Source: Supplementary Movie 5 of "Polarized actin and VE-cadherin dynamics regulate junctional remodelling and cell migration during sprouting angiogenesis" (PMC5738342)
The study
The authors use cultured human umbilical vein endothelial cells (HUVECs), mouse and rat retinas and a fibrin gel sprouting assay to study how cell junctions, the cytoskeleton and cell movement are controlled when new blood vessels form, and what vascular endothelial growth factor (VEGF) does in this.

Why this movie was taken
It is the basic description of the response to VEGF. Confluent HUVEC cultures (10^5 cells per square cm) are filmed by phase-contrast microscopy, with no fluorescent marker; grey levels reflect only optical contrast. There are two panels side by side: left, VEGF at 50 ng/ml; right, PBS as control. Each panel has a clock in hh:mm, which reads 30:00 near the end; the interval between frames is not given. Scale bar 30 µm. The film opens with a title card and fades to black at the end; these are not data.

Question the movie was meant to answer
Do the shape, arrangement or movement of cells in a confluent layer differ between VEGF and control, and if so when and in which cells?

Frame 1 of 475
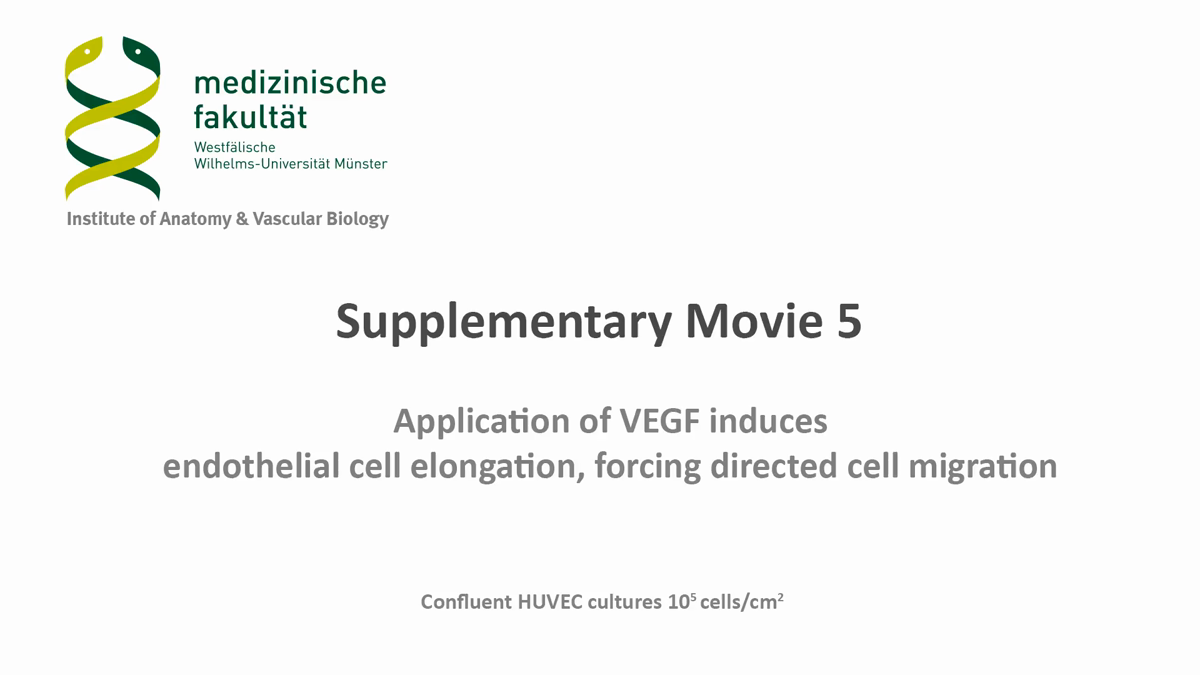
Human umbilical vein endothelial cells form a single flat sheet in culture, much as endothelium lines a vessel. VE-cadherin joins neighbouring cells and is linked through catenins to cortical actin, while integrins hold each cell to the substrate. At confluence the sheet usually takes on a cobblestone pattern, but it is not static: in other work, confluent endothelial cells keep shuffling past one another, pushing small Arp2/3-driven lamellipodia under or over their neighbours while the junctions are remodelled.

VEGF acts mainly through VEGFR2, whose signalling through Src, PI3K and Rho-family GTPases can loosen junctions and reorganise actin within minutes. Changes in cell shape generally take hours, long enough for the cytoskeleton to be rebuilt and gene expression to shift. The experiment asks whether 50 ng/ml VEGF alters shape, arrangement or movement when no free edge invites migration, with PBS-treated cells showing the baseline motility.

The state of the cells cannot be judged yet, because this frame is a title card. It gives the starting density, 10^5 cells per square cm, or roughly 1,000 square µm per cell, and the authors' conclusion that VEGF causes elongation and directed migration. That is a claim to test against the coming frames.

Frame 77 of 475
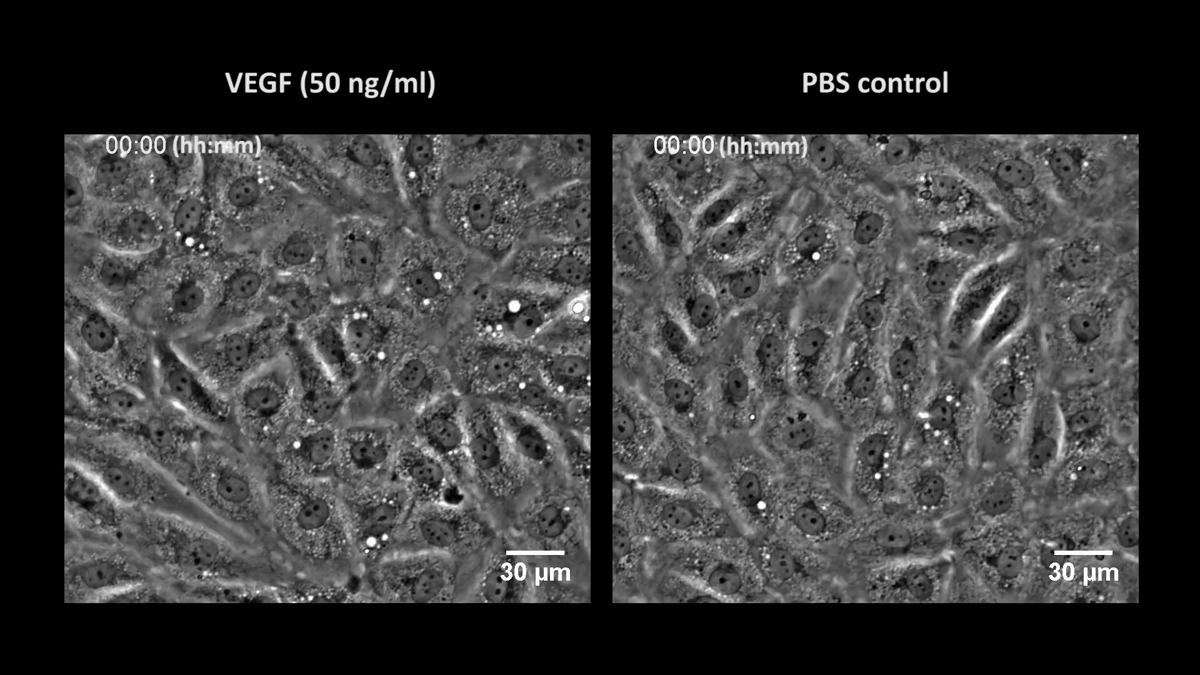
Both cultures start as closed, resting monolayers, with no free edge or obvious gap to draw cells in one direction. At clock 00:00 most cells are broad and polygonal. Organelles crowd around oval nuclei with several nucleoli, and the thin outer cytoplasm meets the neighbours at borders that are hard to trace. Roughly fifty nuclei per field fit the stated density, and the similar packing makes the PBS cells a fair baseline.

The sheets are not uniform, however. Narrow cells with bright flanks lie among the flat ones in both cultures, and some long cells already run in parallel at one corner of the VEGF field. Bright flanks in phase contrast probably mark thicker or steeper cell edges, perhaps where neighbours squeeze or overlap. Elongation is therefore not unique to VEGF, and its effect must appear as a gain in length or alignment beyond this starting mixture. Motility cannot be judged from this first time point.

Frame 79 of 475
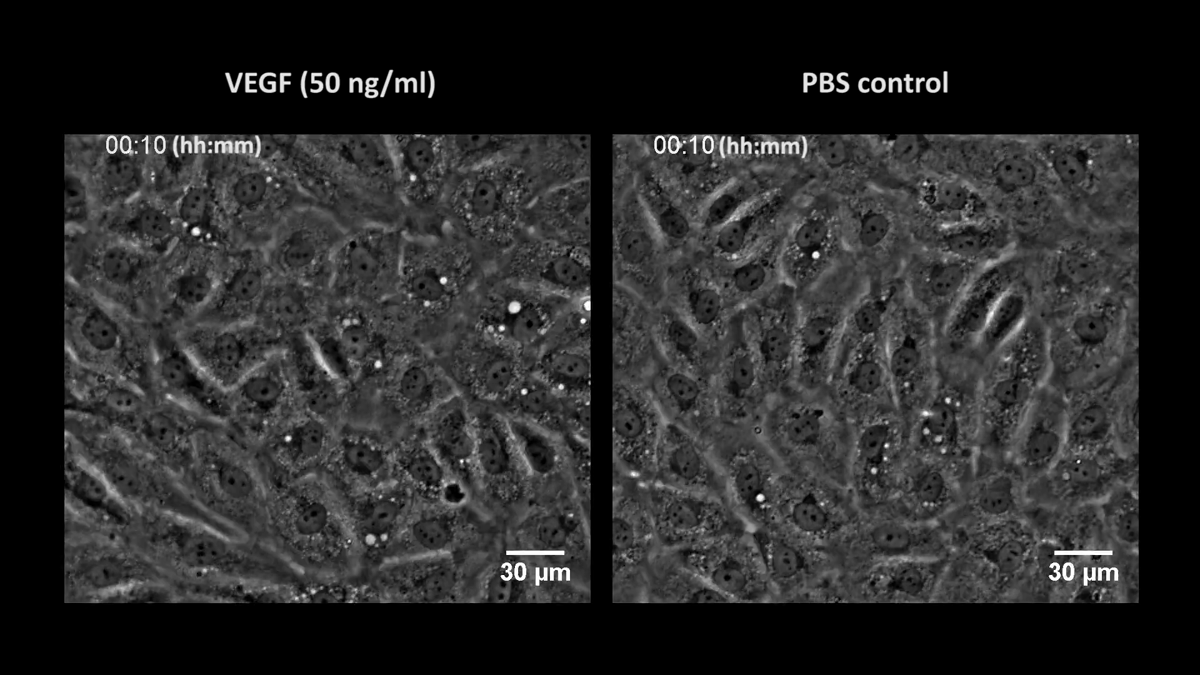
Cells in both closed sheets are already shifting against their neighbours by 00:10, and those in the VEGF field move more: typically about 4 µm, the most mobile about 7 µm, against about 2 µm typically in PBS. Neighbours went in different directions, so stage drift alone cannot explain it, although PBS also has a common shift of about 2 µm that may be drift. VEGFR2 can act on junctions within minutes, but no frame precedes VEGF, so a livelier starting field would look the same.

Cell borders are being remodelled as well. One polygonal VEGF-treated cell now has a continuous V-shaped bright border, while a bright arc beside another has faded. Lamellipodia and actomyosin pull at junctions probably drive this, with the cells staying attached, since no gap opened.

I see no general elongation or alignment yet. The whole picture darkens together in both panels while the cytoplasm keeps its granular texture, so this is a display change and not a response.

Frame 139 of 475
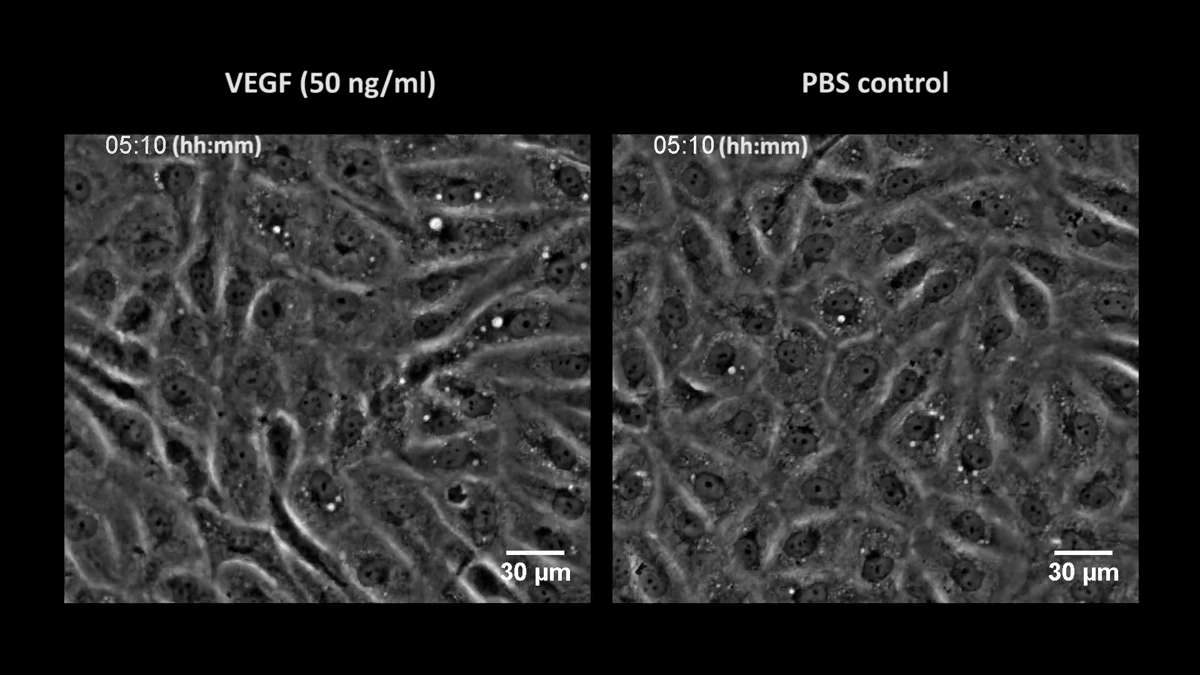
Over five hours the VEGF-treated endothelium begins to organise into local groups of long, neighbouring cells, while the PBS sheet keeps shuffling but stays mostly polygonal. By 01:50 spindle-shaped cells occupy much of the region next to the corner that was already elongated. At 02:40 a tight bundle of very narrow cells stands beside them, but it has dispersed by 04:20, so individual shapes remain reversible. By 05:10 cells on the opposite side of the field have also lengthened in parallel, along a different axis, while many central cells remain broad. This suggests neighbours align locally, without one direction for the whole sheet.

VEGFR2 signalling probably speeds VE-cadherin turnover and reorganises actin along each cell's long axis, letting cells slide past one another while attached. The narrow dark strips could be thick, squeezed cells or small gaps; phase contrast cannot separate these. PBS cells also gain bright edges and briefly narrow, so neither feature alone marks the VEGF response. Because the VEGF field started with some aligned cells, the difference is suggestive, not yet decisive.

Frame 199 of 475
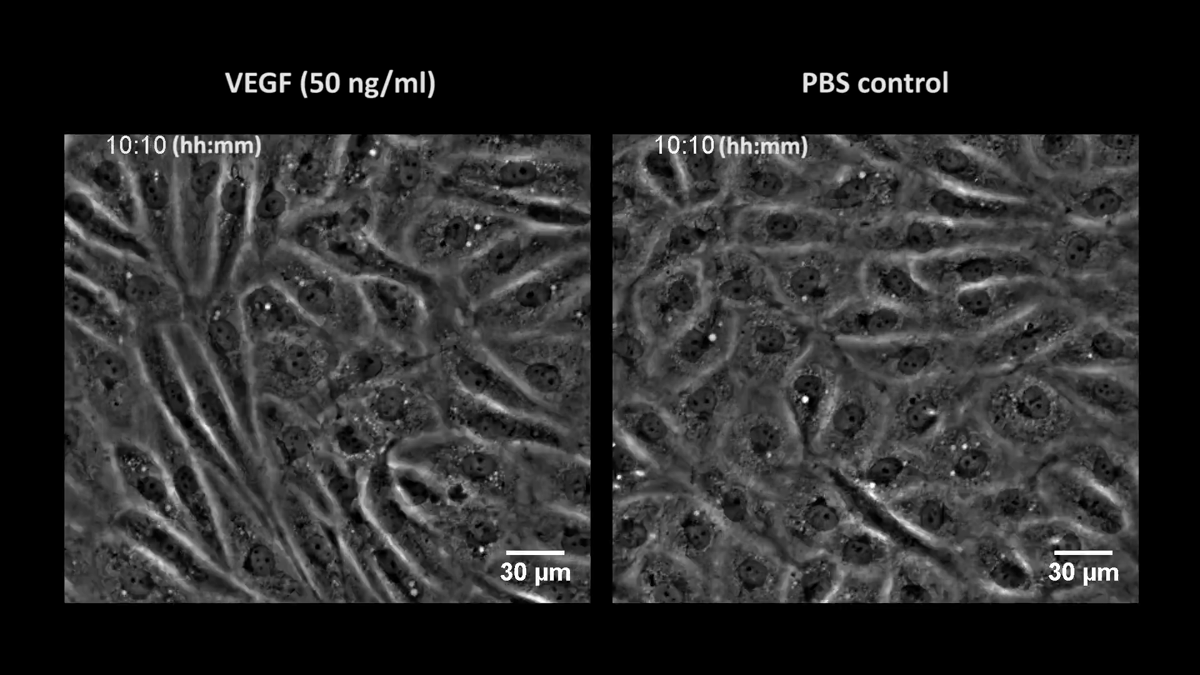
The VEGF-treated endothelium now holds its elongated shape instead of losing it within hours. By 07:40 the cells on the already aligned side form parallel bundles, and by 10:10 these have become a stream of spindles, several around 100 µm long, meeting a second fan of narrow cells end to end. Cells across the rest of the field remain mixed, many still broad, so the response is regional.

Sustained VEGFR2 signalling probably keeps actin bundled along the long axis. Elongation also stretches the junction perimeter, which could thin VE-cadherin at the cell poles; in other endothelial work, lamellipodia arise where VE-cadherin is sparse, so long cells might push from their ends.

The PBS sheet weakens any simple contrast: from about 07:40 its upper cells also lengthen side by side, while the lower ones stay mostly polygonal. Confluent cells can therefore align without added VEGF; here VEGF seems to make elongation stronger and tighter. Shape alone does not show whether the stream travels in one direction.

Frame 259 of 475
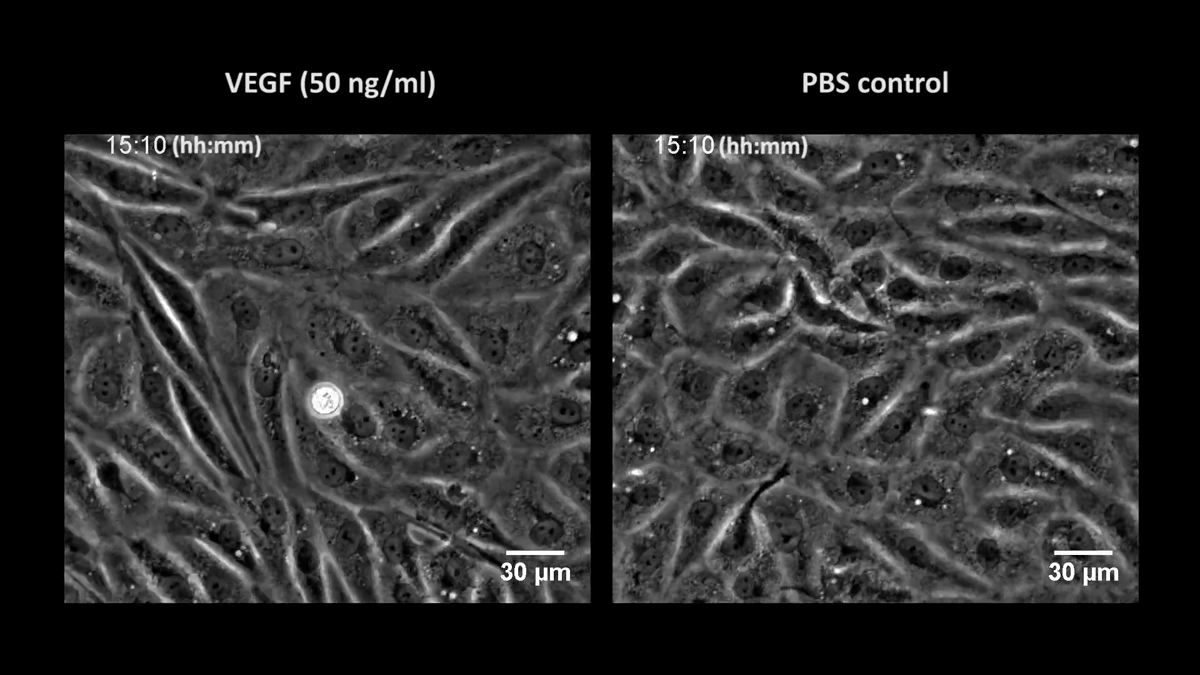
The VEGF-treated stream holds its axis for another five hours, while the groups around it keep reorganising. The end-to-end fan lasts until about 13:10 as a few tapered cells, then gives way to broader ones, and by 15:10 long cells lie there along a different axis. Two spindles push into that area: their tips shift very roughly 50 µm, mostly by 11:40, and one carries its nucleus about 27 µm the same way by 12:20. That is whole-cell travel along the long axis, probably driven by lamellipodia at the cell ends. After 12:10 cells deeper in the stream mostly drift the opposite way, so the shared axis is not a shared direction.

At 12:40 and 13:30 smooth, pale lenses without organelles separate some spindles, and they are gone by 14:20. These are better gap candidates than the dark strips, which mostly look like thick cell bodies, though very thin cytoplasm remains possible.

A cell beside the spindles, still spread at 13:50, blebs at 14:00 and rounds up by 14:10, then turns smooth and smaller without dividing. Blebbing with detachment suggests apoptosis.

The PBS sheet stays aligned above and polygonal below, with a local knot of squeezed cells, so the difference remains one of degree.

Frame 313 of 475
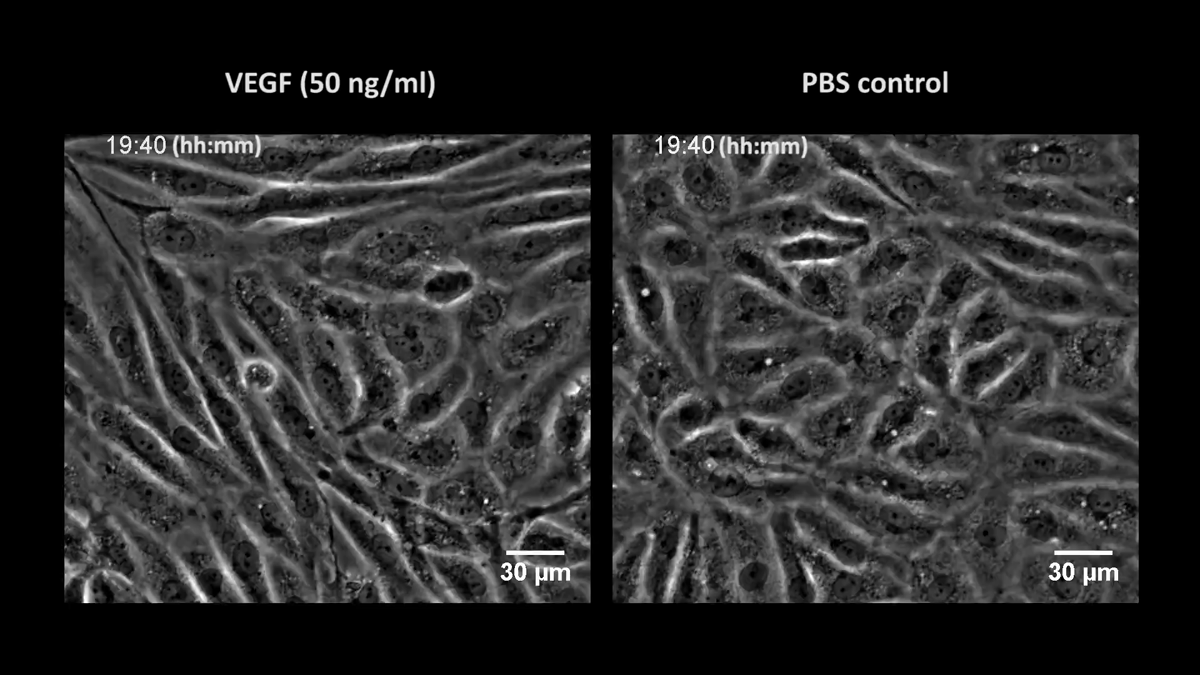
Cells of the VEGF-treated stream now slide past one another in bulk. On its outer side, away from the meeting point with its neighbours, cells flow along the axis at roughly 19 µm/h, and one nucleus covers about 75 µm between 17:20 and 19:20, while cells at the inner edge show little net flow. Polar protrusion with junctions sliding along the flanks probably allows this.

The stream also widens. Cells bordering it were broad at 15:10; from 15:50 to 16:40 long cells lie there along its oblique axis, and by 19:40 parallel spindles fill much of that side. Along another edge, obliquely arranged cells give way to a newer band on a second axis, meeting the first in a wedge whose inside stays broad. Alignment may spread by crowding and pull through VE-cadherin, although incoming spindles could replace broad cells.

The rounded cell shifts roughly 35 µm, never splits and turns from refractile to a dim ring by 18:50, supporting death. A second rounded cell drifts tens of µm, so it is loose, then lodges on the wedge cells from about 18:40.

In PBS, the squeezed knot disperses, and lower cells form a short fan. VEGF's clearest difference is longer, more extensive streams.

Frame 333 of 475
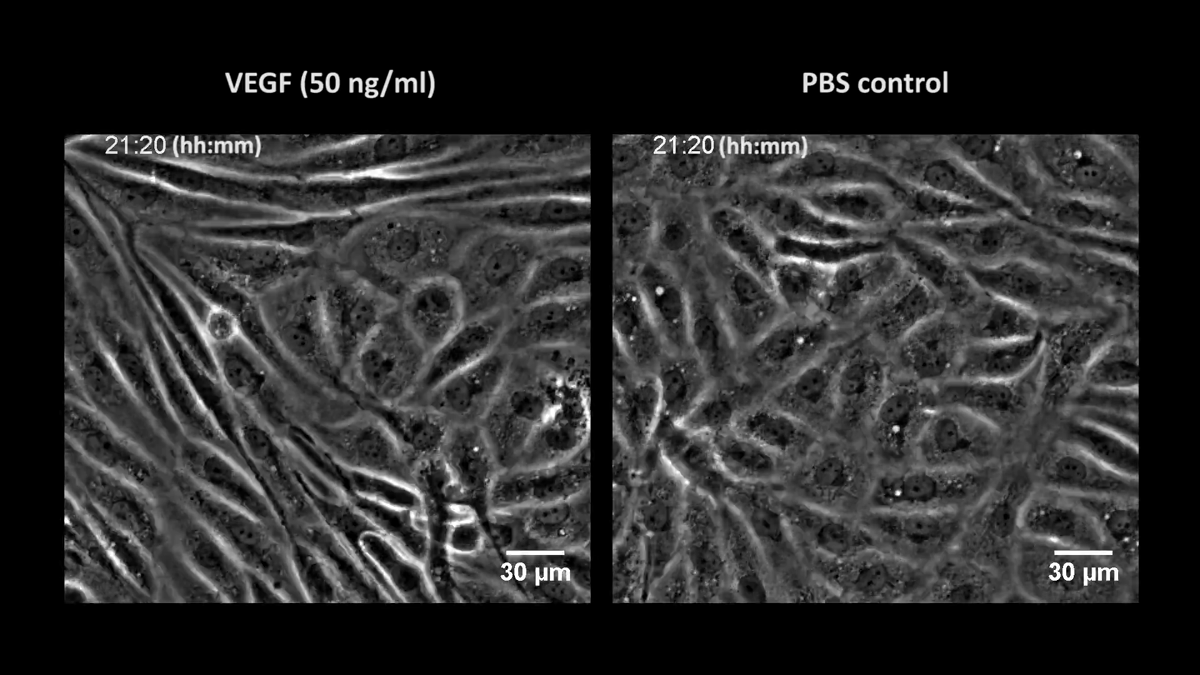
The two VEGF-treated streams tighten where they meet. At 19:40 a broad cell occupied the wedge's apex, but by 21:20 long, narrow cells fill it, while most cells deeper inside stay broad. A rounded cell on the inner edge of the oblique stream moves about 33 µm toward the apex, mostly between 19:50 and 20:30, then nearly stalls. It may ride on the cells beneath, but deeper in this stream net flow still runs away from the apex, so it cannot stand for the stream's direction.

At the oblique stream's other end, order breaks down. Round, bright-rimmed compartments appear by 20:30, change number and shape, and persist at 21:20, while stream cells form blunt, bright-edged ends beside a thick, dark strip. The compartments are as dark inside as squeezed spindles, unlike the pale lenses seen earlier, so contracted or rounded cell parts are more likely than gaps.

The second rounded cell, lodged at the open side of the wedge, probably breaks up: from 20:40 clusters of dark granules appear at its bright remains.

PBS cells also crowd and disperse: one squeezed group relaxes while another converges at a focus, but the centre stays mostly polygonal. Local squeezing needs no added VEGF, whereas long streams remain the stronger difference.

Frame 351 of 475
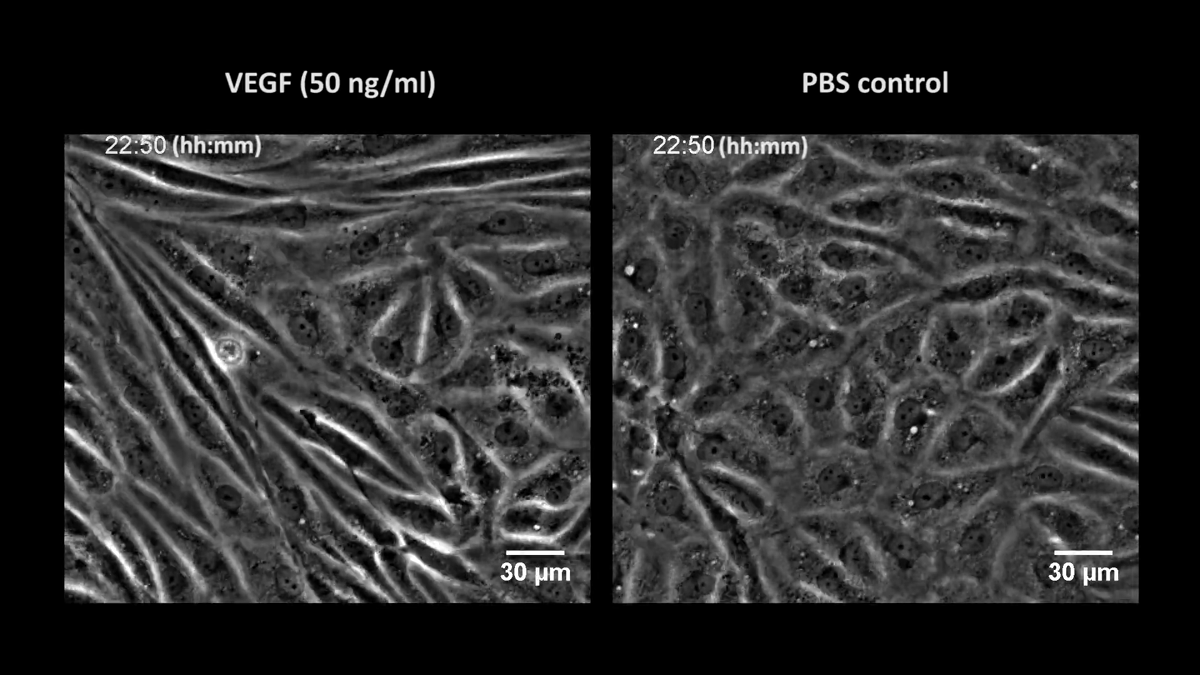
The VEGF-treated oblique stream regains order at its disordered end within about 90 minutes. The dark, bright-rimmed compartments shrink through 21:50 and 22:20, and by 22:50 tightly packed, parallel spindles occupy most of that area, while the thick strip beside them gives way to narrower, curved cells. Rounded or contracted cells probably respread and slide back into line.

Cells at the open side of the wedge appear to take up the remains of the second rounded cell: its bright surface fades from 21:30, and dark granule clusters lie over more than one neighbour by 22:50. Endothelial cells can engulf apoptotic cells in other work (PMC5712531), though granules lying on top would look similar.

Inside the wedge, rounded, broad cells become a fan by 22:20 that narrows toward the newer band by 22:50. Junctional tension may be drawing their borders to a shared point, but these cells have not joined the band.

The rounded cell, nearly still until about 22:00, then retreats roughly 18 µm from the apex, although the inner-edge spindles beside it mostly move toward the apex, so it does not simply report their motion.

PBS cells also relax: the upper squeezed group broadens and the convergent focus loosens, leaving a narrow cell strip beside mostly polygonal neighbours.

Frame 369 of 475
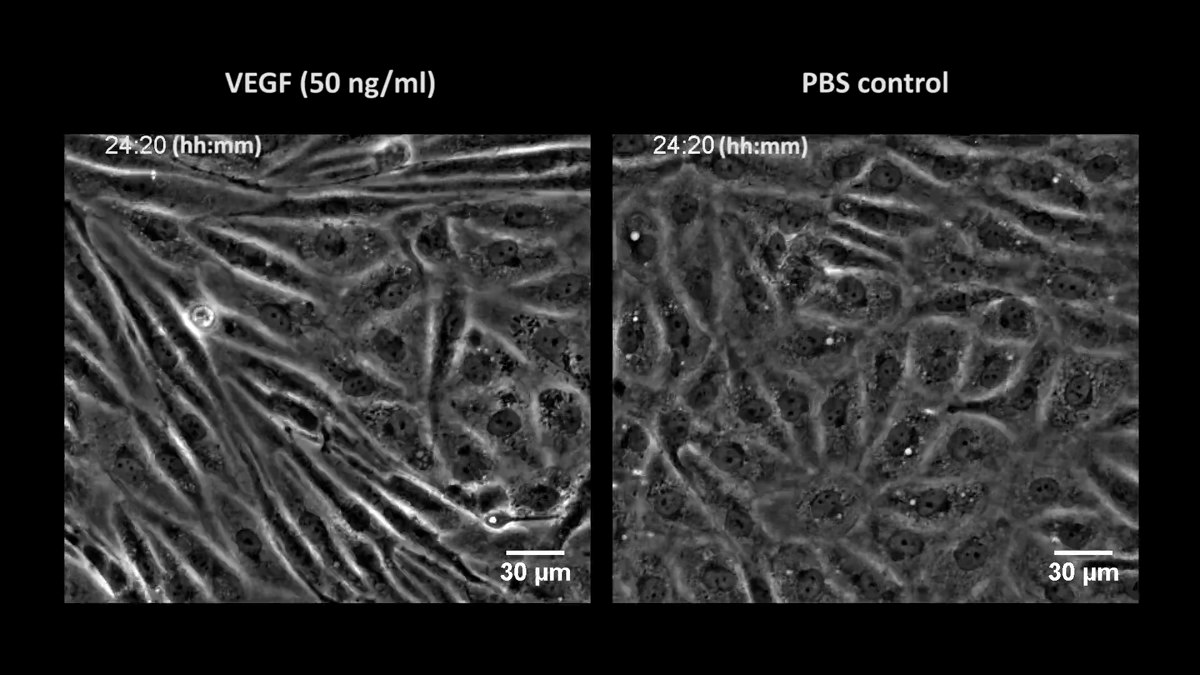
Only the inner edge of the VEGF-treated oblique stream pushes toward the wedge's apex. Front tips there advance roughly 25 µm, mainly by 23:30, and inner-edge flow averages about 8 µm/h toward the apex. Deeper cells of the same stream go the other way, one nucleus by about 24 µm by 24:20. Aligned neighbours thus slide past each other, probably by protruding from opposite poles while VE-cadherin contacts turn over along the flanks. The rounded cell shifts about 22 µm toward the apex, as if carried by the inner edge.

Inside the wedge the fan breaks up. One of its cells stretches from about 23:30 into a long spindle crossing both streams' axes, while its neighbours broaden, so elongation can occur without joining a stream. Dark granules from the broken-up round cell now lie beside the nuclei of about four neighbours, which fits uptake of its remains. A further refractile cell crosses the newer band by 24:20, too fast for crawling, so it is probably loose.

In PBS, lower central cells loosely converge on a broad cell and a few upper cells narrow in parallel, but no long stream forms.

